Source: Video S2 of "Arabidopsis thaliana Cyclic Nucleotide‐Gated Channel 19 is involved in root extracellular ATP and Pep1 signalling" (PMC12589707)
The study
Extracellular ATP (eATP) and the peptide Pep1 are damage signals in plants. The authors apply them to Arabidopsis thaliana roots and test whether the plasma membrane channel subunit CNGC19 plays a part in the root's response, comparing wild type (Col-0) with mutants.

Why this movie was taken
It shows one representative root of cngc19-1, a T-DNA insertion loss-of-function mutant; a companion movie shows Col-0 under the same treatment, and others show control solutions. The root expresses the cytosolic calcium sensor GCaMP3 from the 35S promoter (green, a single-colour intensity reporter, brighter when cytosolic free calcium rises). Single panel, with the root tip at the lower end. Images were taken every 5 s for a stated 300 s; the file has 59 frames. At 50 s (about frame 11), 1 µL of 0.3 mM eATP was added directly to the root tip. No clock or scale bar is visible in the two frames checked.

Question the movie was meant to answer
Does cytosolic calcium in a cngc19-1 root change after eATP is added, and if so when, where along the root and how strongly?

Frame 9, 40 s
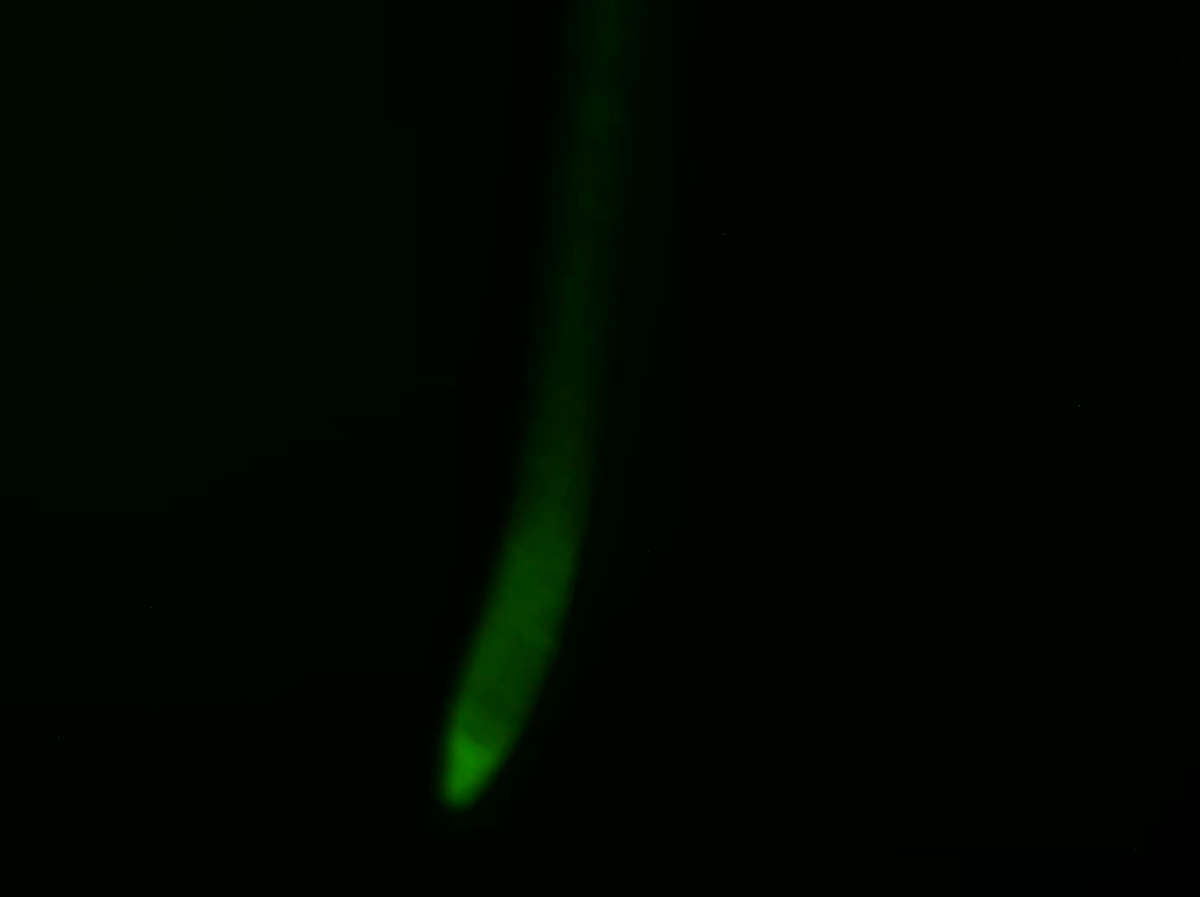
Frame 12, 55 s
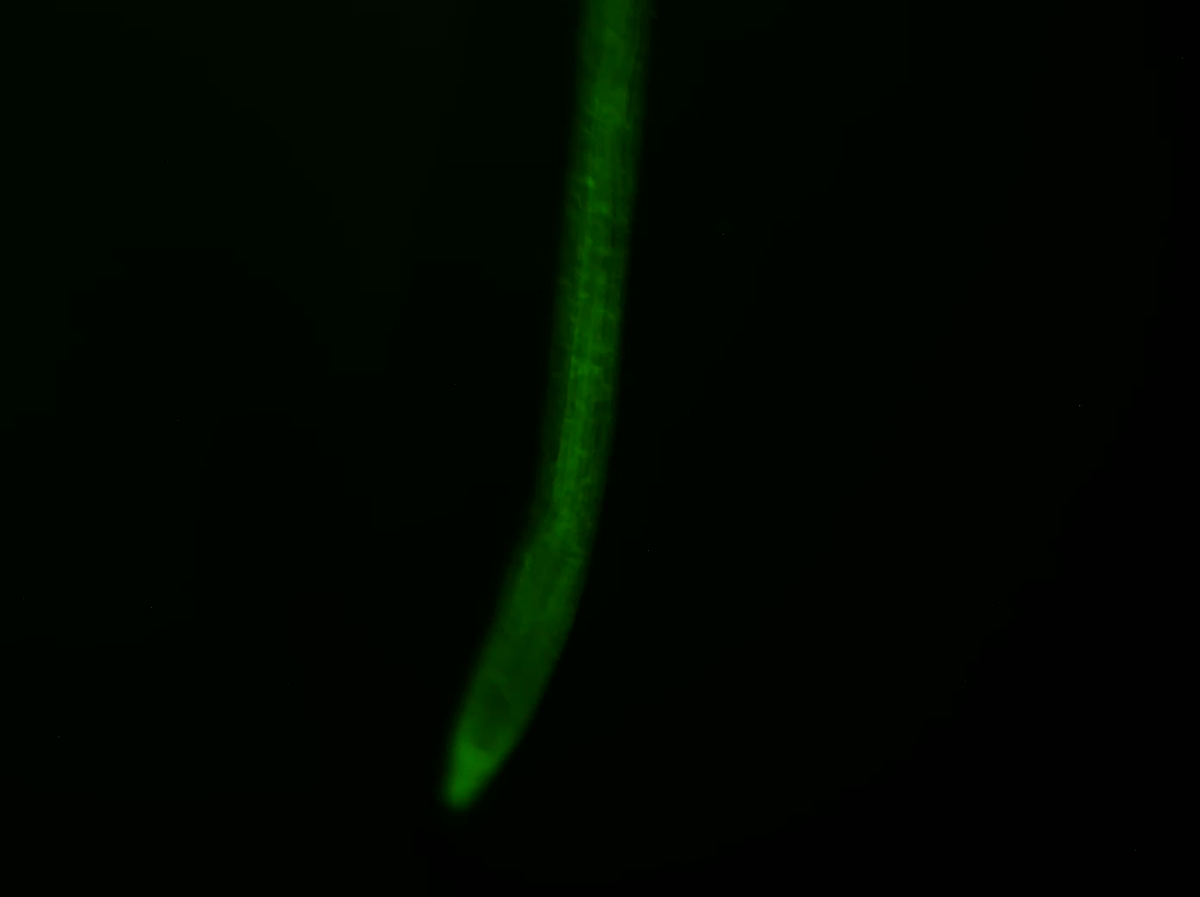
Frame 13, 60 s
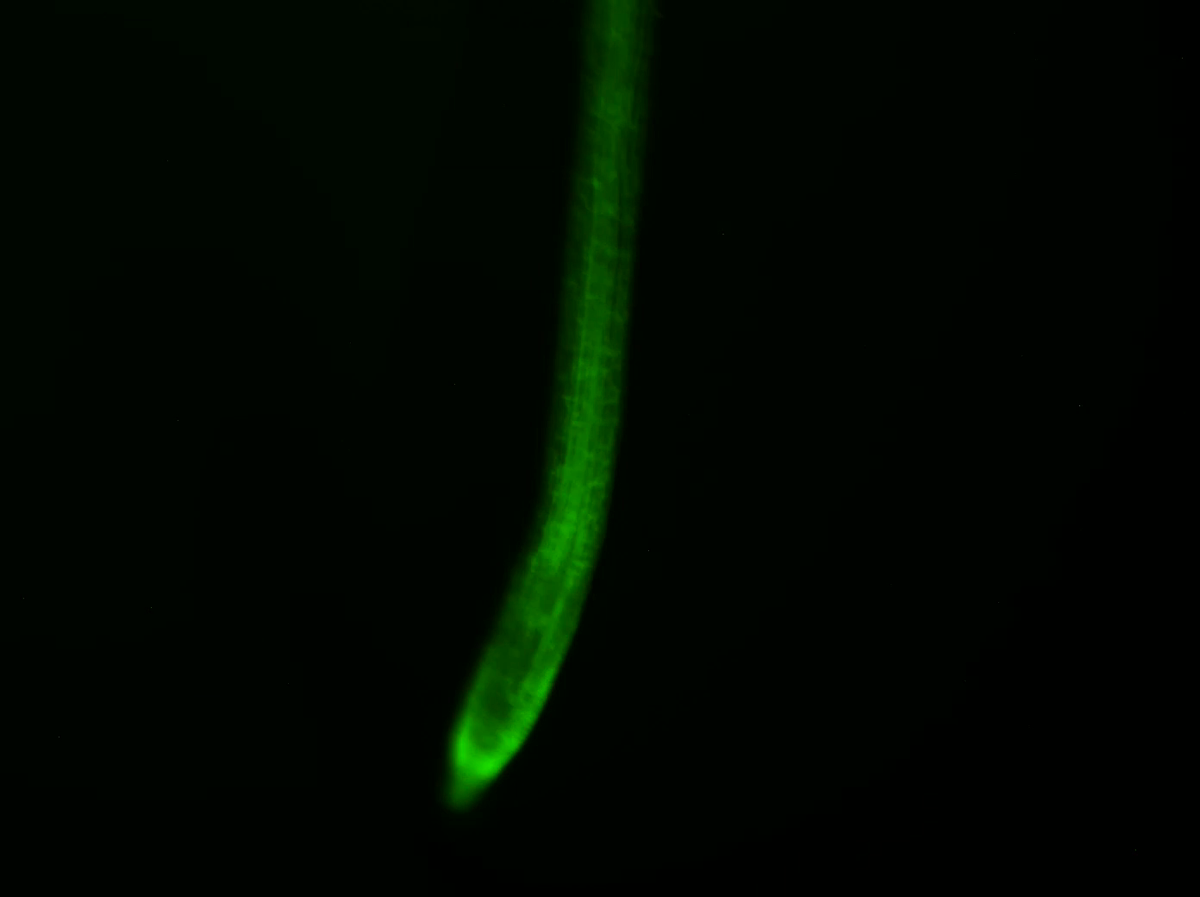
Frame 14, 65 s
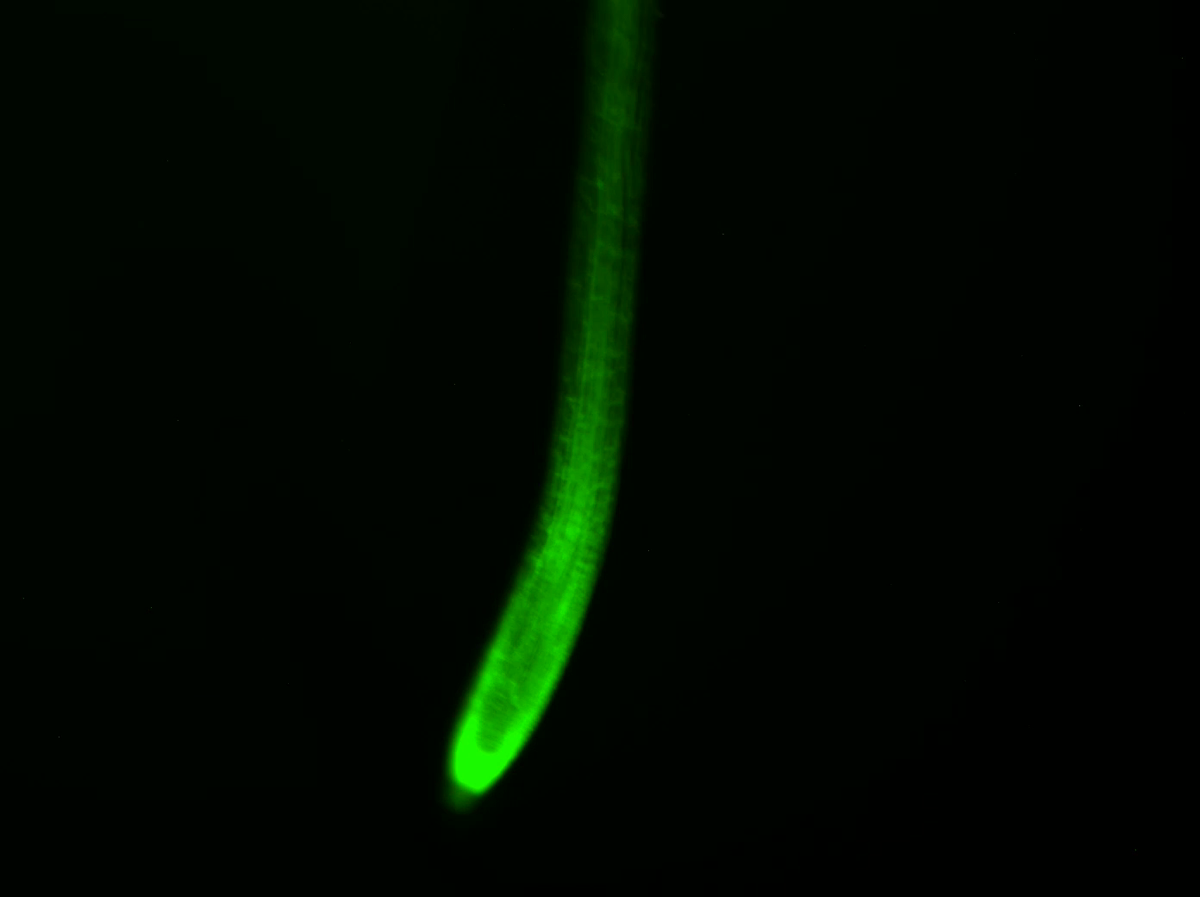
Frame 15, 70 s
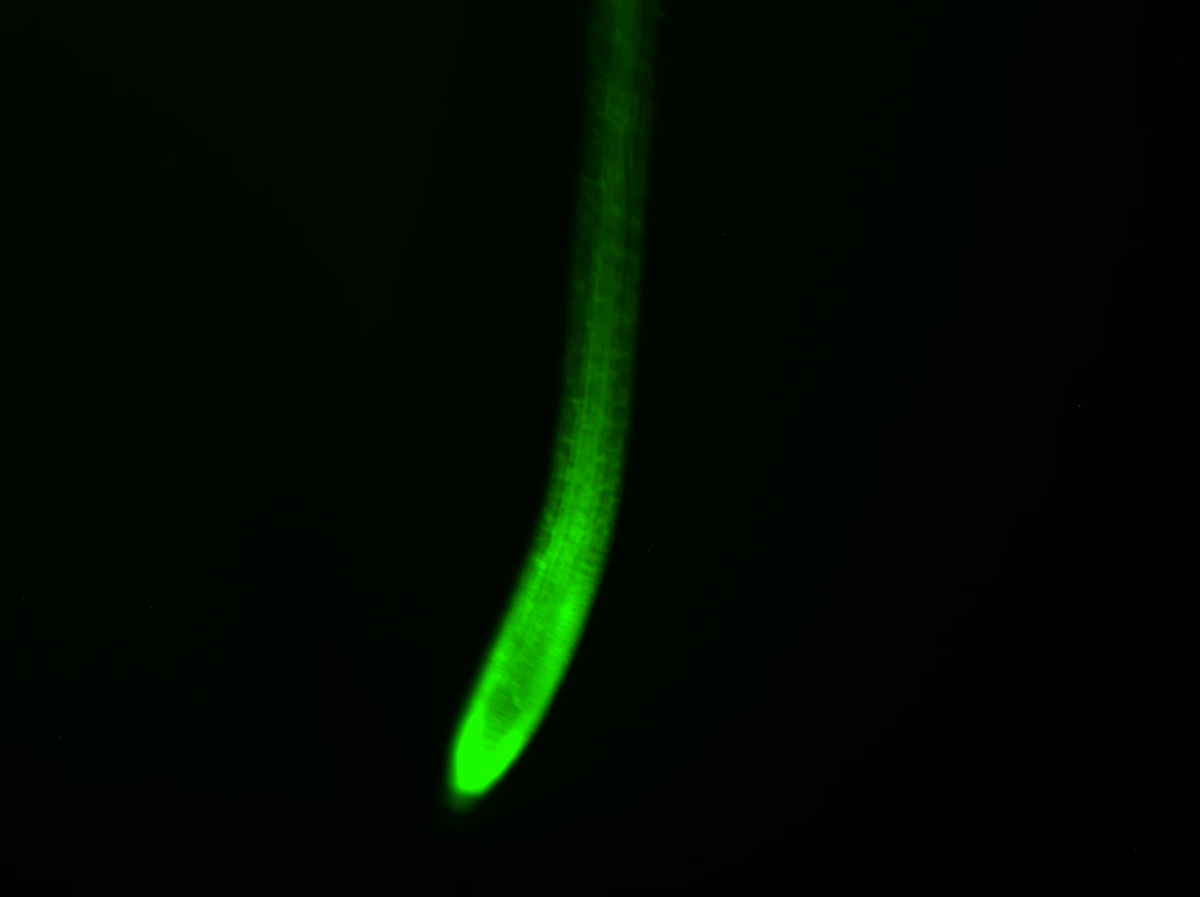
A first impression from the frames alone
A calcium rise enters from the untreated end and travels toward the treated tip, with its source possibly out of view. Frames: at 55 s the older root is already bright and its relative rise (per the notes) is largest at the most shootward visible stretch. The bright region ends near the bend, and by 65 s it has reached the transition zone while the most shootward end fades. If local strain at the bend were the trigger, the bend should lead, but it lags. Inference: the start may lie beyond the field, for example where the root pivots or at a fluid edge. Alternatively, a fast pressure or electrical change may reach all cells and be answered sooner by mature ones. The notes report a similar rise with salt, so ATP is probably not needed.

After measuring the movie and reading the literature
Root calcium rises behind the tip first
In all four root movies with ATP or dilute salt, but in neither of two with plain medium, a drop meant for the Arabidopsis root tip makes calcium rise first in older root about 1.5–2 mm behind the tip and then progressively closer to it; why, and where exactly it starts, is untested.

A drop laid on a root tip should light up the tip first. In this cngc19-1 root it does not. At 55 s the root 1.5–2.2 mm behind the tip is uniformly at about 3.5 times rest, while the last 0.6 mm is at or below rest; half-rise then runs from 52.5 s at 2 mm to 62.3 s at 0.6 mm. Nothing is saturated at those frames. The observation is real, with two amendments: the shootward profile is flat, and the apex has its own rise at 60 s, ahead of the tissue at 0.45–0.6 mm.

The order holds in four of four roots given ATP or 0.6 mM NaCl, two wild type and two mutant, and in neither of two given plain medium. In the two NaCl roots no ATP was added, and the front is slower, 15–17 µm/s. In one it dies out near 0.6 mm; in the other it comes closer to the tip.

What causes it is untested; faster, wider imaging under perfusion would be needed. The plain drops enclose the visible root, so the 'untreated end' was perhaps treated as well. I lean, at even odds, to older root answering contact with the solution sooner than the apex. Three results go against this. The plain drops, which wetted as much root, gave only a step of up to 2.2. The plain-medium wild type moved sideways most, yet responded little, while the NaCl mutant hardly moved and reached 4. And the other plain-medium root has a late apical rise that runs shootward.

The reader's idea of a source out of view stays open. The rise starts clearly inside the field in one of four roots (S4). In two others the top edge is highest at onset, in one of them beside a streak that may be the pipette. Bend strain lags in this movie, but kinks form in two other roots, so strain is not excluded.

The paper says the apex makes the first peak, yet its averages put the sub-apical first peak at 70 s and the apical one at 80 s, with the same order for NaCl and Pep1 in the legends. These are peak times, not onsets. The nearest earlier work, on the same rig, had the apex first and the sub-apex 50 s later; solvent drops are known to raise root calcium. What is left is a modest point: in these four roots the early calcium rise runs toward the tip, partly without ATP.

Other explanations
1. ATP reaching older root directly under the drop. Likely co-cause in S1/S2 (about 50%); not sole cause of the order, as 2 of 2 NaCl roots show it.
2. True cell-to-cell rootward wave (about 35%). For: continuous delay in 4 of 4; in NaCl about 17 µm/s (S3, 1.18 to 0.44 mm) and 15 µm/s (S4, 0.89 to 0.59 mm). Against: zones stimulated together with graded delays look identical; S3 half-rises are not strictly ordered (94.7 s at 0.74 mm, 93.0 s at 0.59 mm); ATP on mature root did not raise the apex across an air gap (PMC6943698).
3. Source beyond the upper border (35–40%): see best explanation; S1 and S3 favour it, S4 opposes.
4. Bending strain (about 20%, raised). Against: the bend lags in S2. For: a kink also appears in S1 at 55 s and S4 at 60 s, and in S1 and S4 the bright region stops near it for a frame. I had called S4 straight; that was wrong.
5. Bodily movement (about 15%): opposed by S7 against S4/S1.
6. Focus/tilt only (about 7%): front and size exceed plain-drop steps; but older root does sharpen on application.
7. Pipette or fluid arriving along older root (about 15%): streak beside the root at the top edge in S1 at 50 s, with the early rise there; 1 movie.

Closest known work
PMC10286661 (Matthus 2022, opened; nearest): same microscope and magnification, 3 µL of 1 mM ATP; apex maximum within 10 s, 2.5 mm region about 50 s later; control drop little change. Opposite order.
PMC6943698 (Matthus 2019, opened): air-gap application; apical ATP drives a later sub-apical rise, ATP on mature root raises that zone but not the apex; zones can act independently. Same: independent sub-apical response. Differs: no rootward front in the passages read.
PMC7503278 (Krogman 2020, opened): a drop of MS control alone raises calcium in the elongation zone, later and lower than ATP. Same: solvent-drop response. Differs: no order along the root in the passages read.
PMC12589707 (source, opened): group peak times have ROI B before ROI A.
PMC9871814 (opened): bidirectional signals to 100 mM NaCl/PEG under controlled flow, away from the first stimulated cells. PMC7570281 (opened): aequorin touch response, no spatial order.
LEFT AS NEW: the within-root map of the order, older root to 0.6 mm or closer, in 4 roots including 2 without added ATP.

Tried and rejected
Single front running into the tip: rejected in S1 and S2 (2 of 2 ATP). Focus alone: unlikely from front and size. Bodily movement as the sole cause: opposed by a check. Withdrawn from my first version: that S3's onset lies in view (the top edge is highest at 55 s); that S4 is straight; that contact/movement is 70% likely; that the NaCl front stops near 0.6 mm (true of S4 only; in S3 half-rise reaches 0.36 mm at 114 s, peak 1.9). The automatic front tracker fails after the zones merge and in S3/S4 frame 12; zone half-rise times were used. Half-rise times for zones without a real peak (S3 177 µm; S4 443 µm and below; most of S7/S8) mean nothing. No test of CNGC19 from single roots.

